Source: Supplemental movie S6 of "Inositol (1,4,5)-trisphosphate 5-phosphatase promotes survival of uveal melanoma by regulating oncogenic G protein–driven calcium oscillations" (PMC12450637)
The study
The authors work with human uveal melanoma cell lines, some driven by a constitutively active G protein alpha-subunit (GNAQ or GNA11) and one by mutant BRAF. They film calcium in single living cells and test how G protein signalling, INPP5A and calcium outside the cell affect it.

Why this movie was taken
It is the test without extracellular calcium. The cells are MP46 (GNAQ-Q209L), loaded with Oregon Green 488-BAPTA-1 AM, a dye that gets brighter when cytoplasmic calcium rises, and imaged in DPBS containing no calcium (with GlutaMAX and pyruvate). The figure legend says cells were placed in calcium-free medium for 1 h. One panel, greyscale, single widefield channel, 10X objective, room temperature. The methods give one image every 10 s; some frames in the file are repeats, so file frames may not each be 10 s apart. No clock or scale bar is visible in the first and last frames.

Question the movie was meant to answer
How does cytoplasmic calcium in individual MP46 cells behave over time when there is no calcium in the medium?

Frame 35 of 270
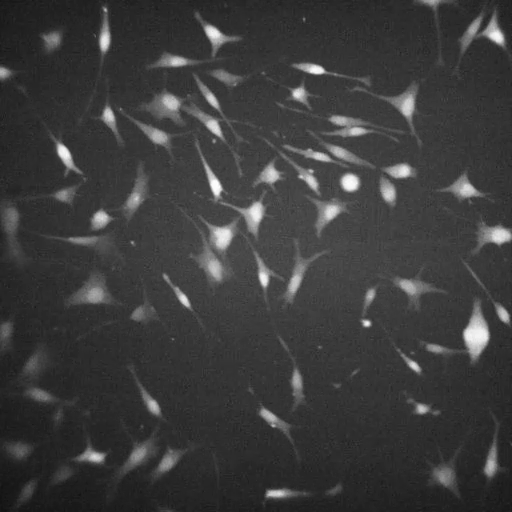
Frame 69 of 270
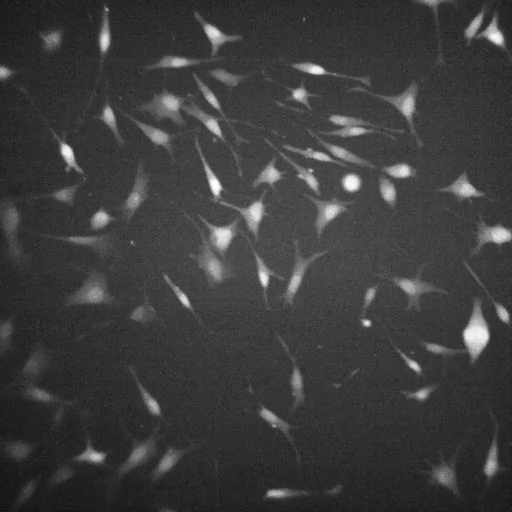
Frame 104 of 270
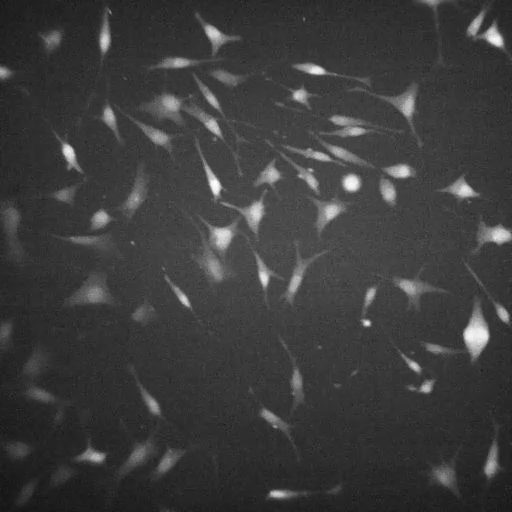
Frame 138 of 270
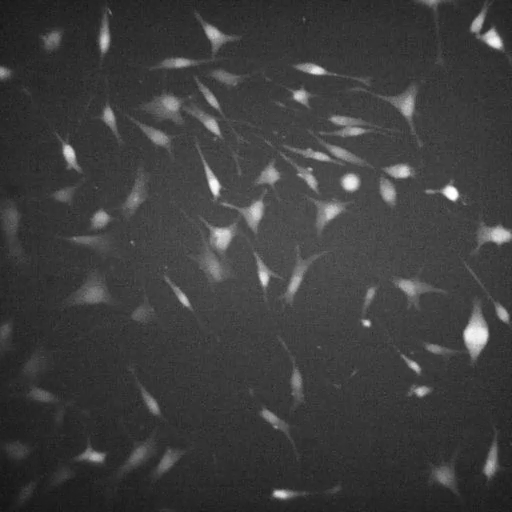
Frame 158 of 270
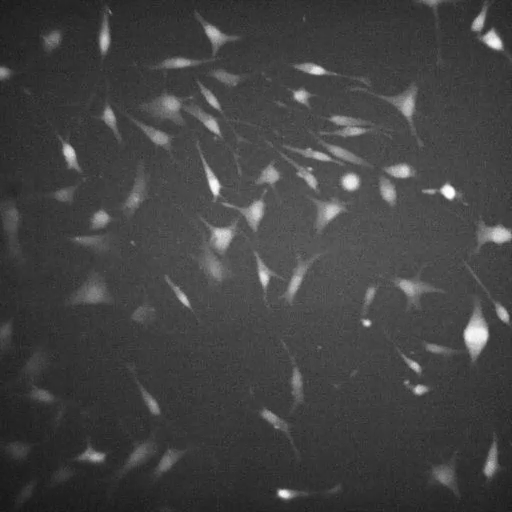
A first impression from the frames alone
The only calcium transient is much longer than typical spikes in the companion movie, with a lingering process signal. Per the notes, the soma rises about 40% within about 30 s, falls to a raised plateau, and returns only by about frame 130, with the process staying raised longer than the soma. At about 180 images over 270 frames that is roughly 5 min, against about 50 s for typical MP46 spikes in movie S3. Without calcium entry, one would expect a release to be short because export is not opposed. A long plateau therefore hints at something other than a normal spike: slow clearance (weak SERCA or plasma membrane pumps), prolonged IP3, mitochondrial re-release, local injury, or entry of trace calcium. It is a single cell, and the two durations may not have been measured the same way.

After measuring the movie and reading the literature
One long calcium plateau without outside calcium
In a dish with no added calcium, one melanoma cell of about 71 sampled had a single calcium rise lasting about five and a half minutes, much longer than the typical spike seen with calcium present but within the range of a few unusually long events there.

What counts against the claim comes first. The event is not unmatched: measured by one rule, 6 of 166 S3 events, about 4 of them in stationary cells, last as long at quarter height, and so do 10 of 616 in S9. It is not the only transient: 3 of 71 sampled S6 positions have an accepted spike, two of them small and brief. And the lingering process signal depends on the background chosen. The tests that would show cause (EGTA, IP3-receptor block, pump or mitochondrial block, membrane dye) cannot be done from these films.

What is seen is still a real calcium signal in one cell. A narrow cell, whose process ends at a small bright body, brightens at frames 80-86, drops to a plateau and switches off at frames 125-135. The peak is about 45-59% above the fading baseline and the plateau 25-31%, against 2-3% noise. Total light rises while area and position stay steady, the bright body is flat, and the soma returns to its expected level. Rounding, focus shift, overlap and lasting dye loss are therefore unlikely.

The S3 spike interval fits the paper's rate if distinct images are 10 s apart. The event then lasts about 5.5 min at quarter height, against a median of 1 to 1.3 min in S3. It lies in the rare long tail: 160 of 166 S3 events are shorter. Widths of slow events shift with the baseline, (85,283) from 23 to 37 images, so the ranking is approximate. One S6 cell cannot show that calcium removal lengthens transients; the two brief events in the same dish speak against it as a general effect.

The simplest account is one store release of the peak-plateau kind in a cell that did not fire again. IP3 receptors, unfilled stores, slow pumps, lasting IP3, trace calcium (no chelator stated) and mild stress are all inference. The process base may rise a second time while the soma is flat, but the size runs from +0.32 to +0.49 with background and nearly vanishes with one choice.

The paper reports no oscillations without calcium and plots one flat trace. It does not mention this event, and a lone transient does not contradict it. The nearest paper I opened describes mesothelial cells that stop oscillating without external calcium while a few show a single transient. What is left as new is one example in uveal melanoma. Side note: mmc3, labelled as the FR900359 movie, oscillates, so its label needs checking.

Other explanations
1. Trace calcium entry: DPBS with no chelator stated. For: sustained plateau. Against: brief events in the same dish. 15%; could add to the best explanation.
2. Sublethal stress or leak. For: several cells in this dish retract, and a neighbour moves and rounds from about frame 60; this could also trigger a real release. Against: steady shape, sharp ending, soma recovery. 12%.
3. Dye buffering or unusual dye load in this cell. Not tested. 6%.
4. Signal from the bright body or a neighbour. Against: body flat within 2%. 3%.
5. Shape, focus, background or fading artefact. Against: flux up with area and centroid steady, neighbours only fading. 4%; background choice does alter the process trace.

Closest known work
PMC4653679 (opened, passages) is nearest: mesothelial cells in <1 uM external calcium did not oscillate, but 'in a few cells, a single Ca2+ transient was visible'; peak-plateau responses occurred in non-oscillating cells; spikes widened under lanthanum insulation. Differs: serum trigger, cell type, and widening came with blocked transport, not calcium removal alone.
PMC12341962 (opened, passages): STIM1/2-knockout HEK293, broad spikes, and plateaus when gadolinium closes the cell. Differs: carbachol, knockout, 2 mM calcium.
PMC6927941 (opened, passages): spontaneous release-based events up to about 300 s in striatal cells; authors suspect store-operated entry helps sustain them.
PMC10965444 (opened, passages): INPP5A loss raises cytosolic calcium in uveal melanoma; no transient lengths or calcium-free test in the passages read.
LEFT AS NEW: only one example, in one uveal melanoma cell, of a lone minutes-long transient in nominally calcium-free medium.

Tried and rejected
The other narrow cell and the moving neighbour as the site: no event in the first, a moving cell in the second. Frame blending: every third frame is a near-exact repeat, the rest are distinct. The rule of a check gave runaway widths from drifting traces; hand-set windows then favoured short S3 widths, so one automatic rule was applied to every event, and it removed the claim that no S3 event is as long. That rule also passes (23,477) and (192,447) in S6; their traces are slow, non-returning or from a cell arriving in the region, so I do not count them as spikes, though this is a judgement on the traces. The slow S6 humps (100,212), (396,43), (493,281) and (153,68) were likewise not counted. The process hump was tested against 600 dim regions and three backgrounds and downgraded.

